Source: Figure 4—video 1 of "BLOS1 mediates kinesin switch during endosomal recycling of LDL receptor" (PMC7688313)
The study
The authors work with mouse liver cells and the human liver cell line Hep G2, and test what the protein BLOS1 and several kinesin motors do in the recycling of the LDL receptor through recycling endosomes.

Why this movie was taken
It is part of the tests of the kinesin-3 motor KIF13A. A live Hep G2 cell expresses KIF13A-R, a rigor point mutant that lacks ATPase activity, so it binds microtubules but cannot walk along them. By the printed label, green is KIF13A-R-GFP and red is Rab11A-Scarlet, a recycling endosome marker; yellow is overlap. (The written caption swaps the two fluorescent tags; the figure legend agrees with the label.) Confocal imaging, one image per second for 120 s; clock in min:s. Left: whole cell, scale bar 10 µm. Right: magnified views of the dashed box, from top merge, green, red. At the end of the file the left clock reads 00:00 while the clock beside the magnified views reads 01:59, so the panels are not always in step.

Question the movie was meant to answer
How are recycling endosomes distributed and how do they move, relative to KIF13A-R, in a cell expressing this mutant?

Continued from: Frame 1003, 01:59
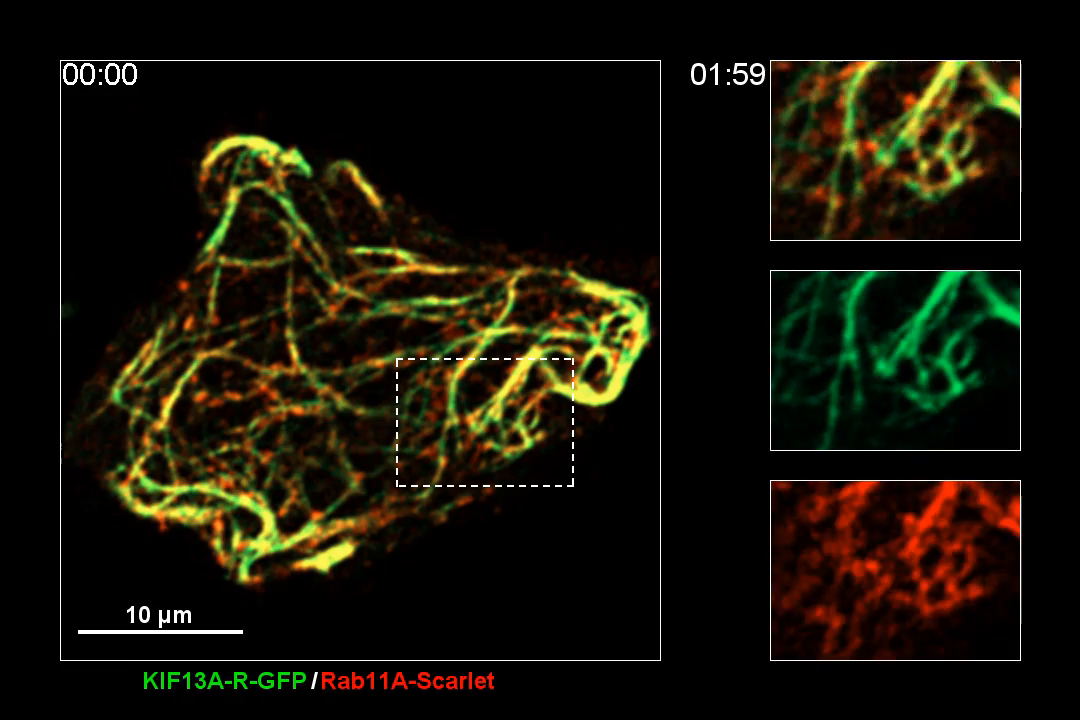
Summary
Recycling endosomes return receptors to the plasma membrane, and in other cells KIF13A binds their Rab11 and pulls the membrane along microtubules. Here the rigor mutant probably keeps the binding but loses the walking. From 00:00, KIF13A-R coats long curved filaments, presumably microtubules, gathered into thick bundles along the margin and in protrusions, and much Rab11A membrane is stretched along them. Through 01:00 and to 01:59 these bundles keep their layout, and about three quarters of the Rab11A spots on them stay where they began. The bundles slowly lose about 9% of their Rab11A while Rab11A between the filaments rises by about a fifth.

Puncta on thin filaments, including most in the cell centre, hold almost as well; only the few away from filaments are clearly mobile, without net outward flow. The magnified replay (00:00–01:59) shows the thick branched bundle nearly fixed and the Rab11A loops at the hooked filaments persisting throughout. A patch beside the lower long track dims by about a fifth around 01:16 but never leaves. After about 01:20, Rab11A builds up beside the bundle's shaft and, mostly after 01:35, beyond its inner end. Second-to-second flicker of the mesh is mostly noise. The motor pattern is still steadier than the membrane.

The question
Recycling endosomes lie largely along KIF13A-R filaments (roughly 80% of the Rab11A signal), especially the thick bundles, with a remainder in meshes and puncta between them. Membrane on the filaments shows no sustained transport for two minutes; the remainder remodels locally over tens of seconds without a shared direction.

The movie answers this clearly for distribution (whole cell, 00:00 and 01:00) and fairly well for movement (whole cell to 01:59; magnified 00:21, 01:24, 01:59). The paper's other movies give a scale: about 82% of Rab11A spots here keep their place over 27 seconds, against about 30% in a non-transfected cell of the KIF3B-R movie, and the trailing end of one active KIF13A tubule moves about four micrometres in some 13 seconds. These are single cells imaged under different conditions. Single endosomes cannot be followed within a continuous coat, and brief runs may be missed. The file holds at least two different images per printed second, so the exact timing is uncertain. The movie alone cannot show that the mutation causes the immobility or blocks LDL receptor recycling.

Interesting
1. KIF13A-R filaments form thick bundles that loop along the margin. A rigor kinesin-1 at high expression bundles microtubules and makes mitochondria cluster around the nucleus, but at low expression leaves organelle transport near normal (PMC9998657). Some stalling here could therefore come from altered or crowded tracks instead of direct tethering. The bundles are clear; their cause is uncertain. Label tubulin in untransfected, wild-type and low-expression mutant cells, compare a mutant lacking the cargo-binding tail, and test nocodazole resistance.

2. Rab11A slowly shifts from the bundles to the space between them, more than KIF13A-R does. Membrane may leave or exchange on fixed motors. My confidence is moderate: uniform bleaching would not raise Rab11A between filaments, but a focal change could contribute. Bleach each label separately on a bundle and compare recovery, or photoactivate Rab11A there, with volume imaging.

3. Thick bundles stay still while some thin KIF13A-R filaments shift, and the Rab11A carried per motor signal varies about threefold among thin filaments. Membrane capture may need enough motors, an adaptor or a particular microtubule type. The difference is fairly clear; its explanation is a guess. Compare Rab11A with motor density per filament, and stain Rab11 adaptors and tubulin modifications.

